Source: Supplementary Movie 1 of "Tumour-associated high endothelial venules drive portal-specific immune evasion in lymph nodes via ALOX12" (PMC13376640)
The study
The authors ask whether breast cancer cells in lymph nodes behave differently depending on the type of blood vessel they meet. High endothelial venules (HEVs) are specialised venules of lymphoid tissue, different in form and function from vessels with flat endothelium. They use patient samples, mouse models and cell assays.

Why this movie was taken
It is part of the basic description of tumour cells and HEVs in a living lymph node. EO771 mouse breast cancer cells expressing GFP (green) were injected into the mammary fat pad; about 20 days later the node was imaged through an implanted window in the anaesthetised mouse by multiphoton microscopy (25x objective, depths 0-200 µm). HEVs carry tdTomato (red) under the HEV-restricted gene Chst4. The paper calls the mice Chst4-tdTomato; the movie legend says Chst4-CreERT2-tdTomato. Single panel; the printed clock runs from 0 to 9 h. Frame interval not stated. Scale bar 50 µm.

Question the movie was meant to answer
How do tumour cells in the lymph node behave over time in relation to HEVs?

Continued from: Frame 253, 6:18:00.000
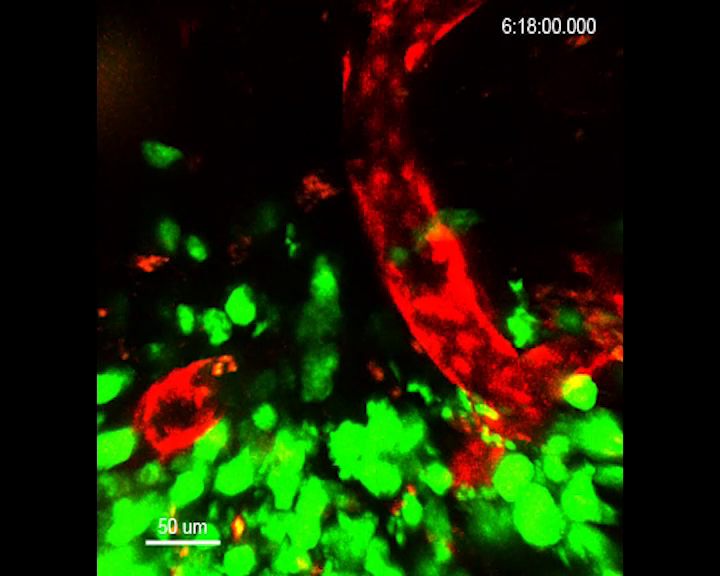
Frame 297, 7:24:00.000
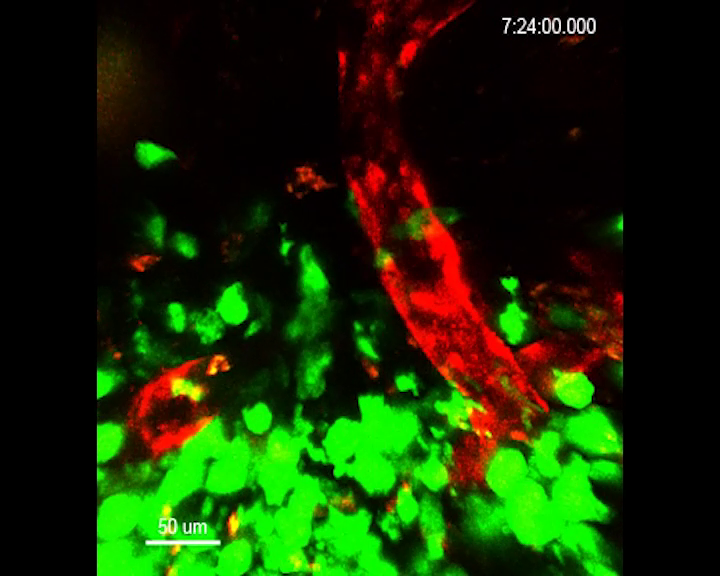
The lone cell now straddles the long HEV's wall. More of its body shifts inward until only about a fifth remains outside, while the wall itself and the vessel's width stay nearly unchanged, so a tilting slice explains this poorly. Since 3:51 it has moved some 18 µm inward relative to the wall; cells by the side branch have gained less than half as much.

The small body released from its tip separates fully by about 6:24 and reaches the opposite wall by 7:24, crossing about 10 µm of the vessel. A shed fragment may be carried passively, but a motile piece of tumour cell, or a leukocyte that has swallowed GFP-positive material, would also fit.

The ring-shaped HEV is no longer free of tumour material. A GFP-positive patch appears at its wall by about 6:30, is clear by 6:39 and persists, reaching roughly 20 µm along the inner edge of the endothelium. This may be a cell pushing through, or one lying above or below the wall.

At the junction, faint streaks appear within the vessel and fragments give way to a larger GFP-positive mass against the wall after 7:00. GFP rises about 40% field-wide at 6:54 without tdTomato, so faint material is easier to see from then on, but the ring patch and the streaks precede that step.

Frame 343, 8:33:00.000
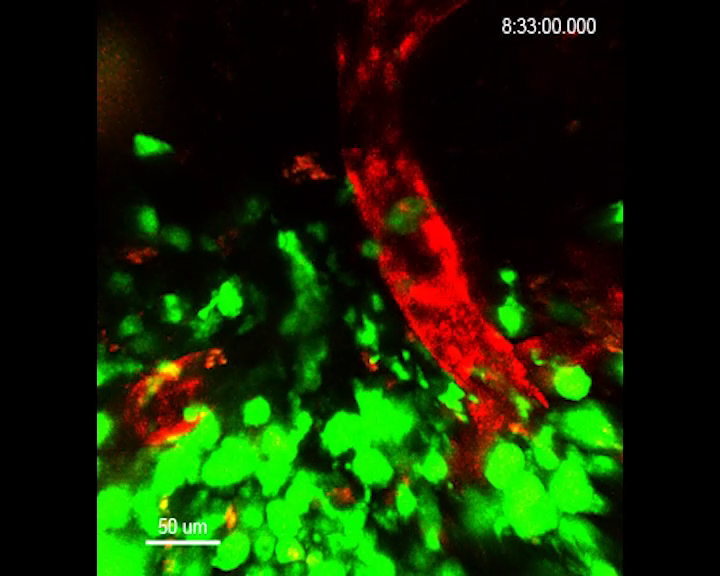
The lone cell finishes passing the long HEV's wall in this plane. A narrow tail trails outside until about 8:03, and by 8:09 the cell has rounded up to about 31–34 µm long within the vessel, with an unbroken line of tdTomato-positive wall on its tissue side. This is the movie's strongest candidate for intravasation. The small tdTomato spot over its centre was there before the cell arrived, so it is probably endothelium above or below over which the cell slides; a position just outside the roof or floor of the vessel is less likely but not excluded.

The small body shed earlier does the reverse: it passes the opposite wall by about 8:00 and ends a few micrometres outside. Such crossing suggests active movement, by a motile fragment or a phagocyte carrying GFP.

At the side branch, the long-attached round cell extends a thin process, and by 8:21–8:33 a small GFP-positive piece lies at its end within the branch. At the ring, the first patch shifts along the wall, and a second body from the cluster shows a lobe at the rim by 8:09 that curls over the inner edge by 8:33.

At the junction, the mass shrinks and more small fragments lie scattered outside; debris, possibly inside phagocytes, regains ground.

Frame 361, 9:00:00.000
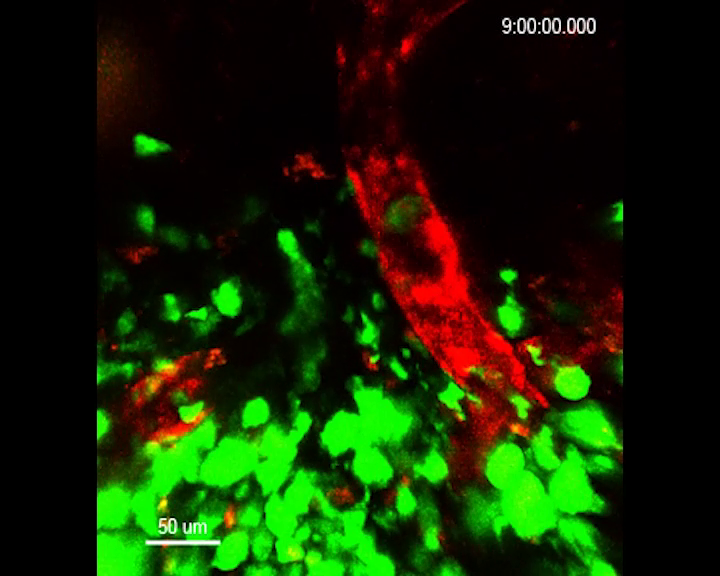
A tumour cell pushes across the wall of the ring-shaped HEV, the movie's fastest and clearest step toward entry. The lobe that had curled over the inner edge rounds up at 8:36; by 8:42 a piece about 7–8 µm wide lies deeper inside, separate in this slice, and fades from 8:48. Behind it a larger GFP-positive body fills in, about 17 µm long, and by 8:54 it is cut off from the cluster by a continuous band of tdTomato-labelled endothelium. Neighbouring cells and the wall move no more than about 1–2 µm, so tissue drift explains this poorly. A leading protrusion or bleb followed by part of the cell body is likely; whether the whole cell followed is not shown, and the vessel's roof or floor could still separate the body from the blood. Tumour cells entering nodal HEVs have been reported in other mouse work (PMC9213382).

Dim GFP haze drops across the field at 8:36 without any change in tdTomato, a detection change that does not affect these bright pieces.

The lone cell stays within the long HEV, easing another 2–3 µm inward. The small body remains outside the opposite wall, the piece within the side branch persists, and the junction fragments mostly persist. No cell is seen leaving in blood.

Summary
HEVs admit circulating lymphocytes through plump, Chst4-expressing endothelium. Here that endothelium shares the node with an established EO771 metastasis. Until 3:48, rounded tumour cells kept their neighbours beside the HEVs and nearly all displacement was shared with vessels and autofluorescent bodies. The exception is the lone cell, whose distance to the long HEV shrank by about 10 µm, partly through tissue strain. At 3:51 the node slipped or was refocused and signal rose, which limits comparison with earlier frames.

Tumour-vessel relations then changed. The lone cell stretched across the wall, sent a process into the vessel at 5:48 that shed a small body by about 6:24, straddled the wall by 7:24 and lay rounded within the outline by 8:09. The small body crossed to and beyond the opposite wall. GFP-positive pieces gathered at the junction from about 4:48. Tumour material reached the ring-shaped HEV's wall by 6:30, and from 8:36 to 9:00 a lobe, then a larger body, crossed its inner edge. A cell at the side branch put out a process by 8:33. GFP detection stepped up at 5:12, 5:51 and 6:54, so field-wide brightening is not biology.

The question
The movie answers in large part. Tumour cells sit beside HEVs for hours, and a few then slowly squeeze through the wall. After 3:51 the lone cell moves about 30 µm inward relative to the wall, against roughly 10 µm for cells by the side branch, while the vessel's width hardly changes; it elongates, trails a tail and ends with wall behind it. That makes intravasation the best explanation, at a pace of hours. At the ring, the final push takes under half an hour. Proof is lacking, because lumen and depth are not marked and no cell is seen leaving in blood. Without a flat-walled vessel in view, preference for HEVs cannot be judged.

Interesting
The body shed from the lone cell's process, about 10–12 µm wide, moves across the long HEV and out past its far wall. It may be a motile tumour fragment or a leukocyte carrying tumour material. Confidence in the path is fairly high, in its identity low. Labelled myeloid cells and a nuclear tumour marker would tell.

Small GFP-positive pieces multiply between the clusters and the long HEV. The increase survives allowance for the detection steps, so I am fairly sure of it. They could be blebs, dying-cell debris or material inside phagocytes; imaging damage may contribute. Labelled macrophages, a caspase reporter and an unexposed control region would test it.

Tumour cells lose their roundness: the far isolated cell goes from round at 0:00 to wedge-shaped at 9:00, and others become angular. They may be switching to protrusive migration. Confidence is moderate; F-actin imaging in depth stacks, with Rho-kinase inhibition, would help.

The ring-shaped HEV's open lumen at 5:45 looks flattened and partly filled by 9:00. Tumour pressure or entering cells could obstruct it and alter flow or lymphocyte entry. Confidence is low, since a slanted slice looks similar. Intravascular dextran, depth stacks and labelled lymphocytes would test both lumen and flow.

